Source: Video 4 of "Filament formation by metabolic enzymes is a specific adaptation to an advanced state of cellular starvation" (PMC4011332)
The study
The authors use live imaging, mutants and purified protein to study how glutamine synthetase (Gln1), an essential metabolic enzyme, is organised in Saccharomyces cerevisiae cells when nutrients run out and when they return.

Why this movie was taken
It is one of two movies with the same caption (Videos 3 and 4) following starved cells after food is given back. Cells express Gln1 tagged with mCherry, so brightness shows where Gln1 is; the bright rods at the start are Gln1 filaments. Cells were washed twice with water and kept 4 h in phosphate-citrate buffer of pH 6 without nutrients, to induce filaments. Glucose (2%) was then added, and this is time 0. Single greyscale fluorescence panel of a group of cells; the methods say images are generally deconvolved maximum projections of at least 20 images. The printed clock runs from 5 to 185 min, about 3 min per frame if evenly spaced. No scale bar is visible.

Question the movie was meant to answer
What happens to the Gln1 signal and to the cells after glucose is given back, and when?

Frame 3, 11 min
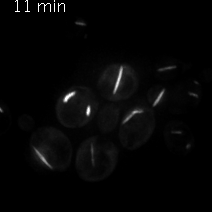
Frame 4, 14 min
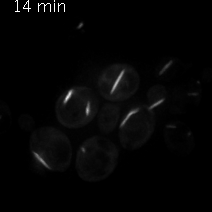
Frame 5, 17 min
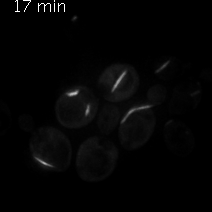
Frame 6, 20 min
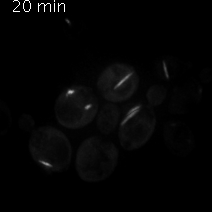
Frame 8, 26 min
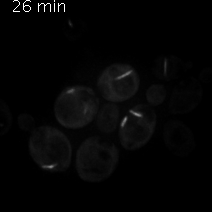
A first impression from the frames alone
Cells that clear Gln1 filaments first are not the first to bud; the order looks reversed. Seen: the bottom cell is rod-free by 17 min and the left cell by 32 min, yet neither shows a convincing bud by 185 min. The upper central cell clears by 41 min and buds at about 161-164 min. The right-hand cell clears by 47 min and probably buds by 182 min. The upper-right cell keeps a speck to 59 min, and its existing bud then grows. Inference: if filaments only sequester inactive enzyme, early release should help early regrowth, and these cells give no sign of that. Filament persistence may mark cells in a different cell-cycle or metabolic state, or preserve enzyme for later use. Only about five cells are scored and one already had a bud, so chance is a serious alternative.

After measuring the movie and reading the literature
Filament loss does not predict budding order here
In one field of refed starved yeast the two of five scorable cells that made a new bud were the last of the five to lose their enzyme filaments, but so few cells, three of which never budded on film and one of which probably began with a bud attached, cannot show that the order is reversed.

The test this claim needs, rank correlation among many unbudded cells, cannot be run: the field gives two new buds among five scorable cells, and the other refeeding movies hold one cell each.

Starved yeast store glutamine synthetase in rods that dissolve when glucose returns. If rods merely hold enzyme back, cells that clear first might bud first. The reader saw the opposite.

The events are largely real. Rods are gone from the bottom cell by 17 min, left by 32, lower-left (omitted by the reader) by 38, upper-central by 41 and right by 47. Buds appear on the upper-central cell at 161 and the right cell at about 180. None of the other three shows a bud by 185 min, judged by eye.

The order is weak evidence. Six of seven informative pairs are reversed, with permutation p of 0.15 one-sided or 0.30 two-sided. Adding two dim cells as non-budders strengthens it to 0.071 and 0.143; treating one dim cell's odd outline as a bud removes it (0.38 and 0.75). Between the two budders, the earlier clearer budded earlier.

One budder is probably not comparable. Its small neighbour's rod slides to their junction, straddles it, then is continuous with the right cell's rod. The right cell's rod mass rises from 6071 to 6615 at that step while rods in four of four reference cells shrink. The pair's total falls slightly faster than the references, so some loss occurs too. I infer, from this one pair, a shared bud neck and a cell already mid-cycle; the neck itself is not resolved. Leaving that cell out gives p of 0.25. The upper-right cell is visibly budded from the start.

Videos 3 and 5 show no reversal: one cell clears at 23-25 min with a bud by 35, the other clears at 56-60 and buds near 170 under a different promoter. A faint swelling in Video 3 may even precede complete clearing.

The paper plots no per-cell relation. Its Y81A mutant dissolves slowly and regrows later in bulk despite normal plate growth, which opposes a benefit of persistence without fixing the correlation among wild-type cells. The nearest study opened found granule-rich cells rebudding later.

My judgement is chance with mixed starting states, about 80%; cause is untested. What stands: in the two cells of this field that budded, the bud came about two hours after rods vanished, so dissolution alone did not set its time. Nothing wider follows.

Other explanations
1. Genuine inverse link (about 6%). For: 6 of 7 pairs; p = 0.071 one-sided if two dim cells count as non-budders. Against: forward order within the 2 budders; losing the probable mother leaves p = 0.25; across Videos 3 and 5 the earlier clearer buds earlier (n = 1 each, different conditions); Y81A, which dissolves slowly, regrows later in bulk, though a mutant population does not fix the wild-type cell-to-cell correlation.
2. Missed buds on early-clearing cells (about 8%). For: maximum projection; failed automated test; odd outline on one dim cell. Against: two small buds were detected; 0 of 3 outlines shows one.
3. Poor recovery or imaging damage in some cells (about 6% as main cause). For: new buds at 161 and about 180 min against 35 in Video 3. Against: small left cell grows from 294 to 820 px (rough segmentation). No viability mark, so untested.
4. For the right cell: its neighbour's rod dissolved and the right cell's own rod split, with no shared neck. For: the pair's total falls slightly faster than the references (0.69 against 0.71-0.91), frames are 3 min apart, and no neck is resolved. Against: rod straddles the junction at 14 min, and the right cell's rod mass rises while 4 of 4 references fall.
Forward coupling, as the paper proposes, may coexist with the main explanation; it is not tested here.

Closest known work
Nearest in kind: PMC5349021 (opened, passages): single-cell time-lapse rebudding after refeeding, at least 182 cells per sample; non-quiescent cells, enriched in actin bodies and other granules, rebud later; actin bodies reorganise before budding; many pre-existing small buds do not grow at once. Differs: stationary phase, other structures, direction opposite to the claim.
PMC4011332 (source, opened): same enzyme, bulk dissolution against regrowth with Y81A.
PMC6177259 (opened, passages): single cells with actin bodies or proteasome granules mostly re-enter within 6 h; presence, not clearing time.
PMC8641951 (opened, passages): slow-disassembling CTP synthase mutant grows more slowly; controlled disassembly proposed to help. Bulk.
PMC7358136 (opened, passages): eIF2B filaments dissolve in under 10 min; no bud timing in the passages read.
PMC8858994 (abstract only): E. coli regrowth delay correlates with dissolution of polar foci.
Left as new: nothing established. Gln1 clearing against bud time per cell was not found in print, but five cells do not answer it.

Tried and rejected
Radial edge-gain bud test: strongest gains in early-clearing cells lay mostly toward touching neighbours, but one free-edge direction on the bottom cell also gained (0.68 at 120 degrees); thresholds drifted and no bud is seen there at high gain, so the test was dropped. Watershed areas failed for most large cells. Odd outline on the far-right low cell from about 110 min: probably a vacuole or clipped edge, not scored, but tested as a bud for sensitivity. Video 3 bud-site trace did not give a sharp onset (16-28 before 29 min, 26-30 after 31); a faint swelling may be present from about 21 min, overlapping the last rod signal, so 'bud by 35' is a latest time. No frozen consecutive frames.

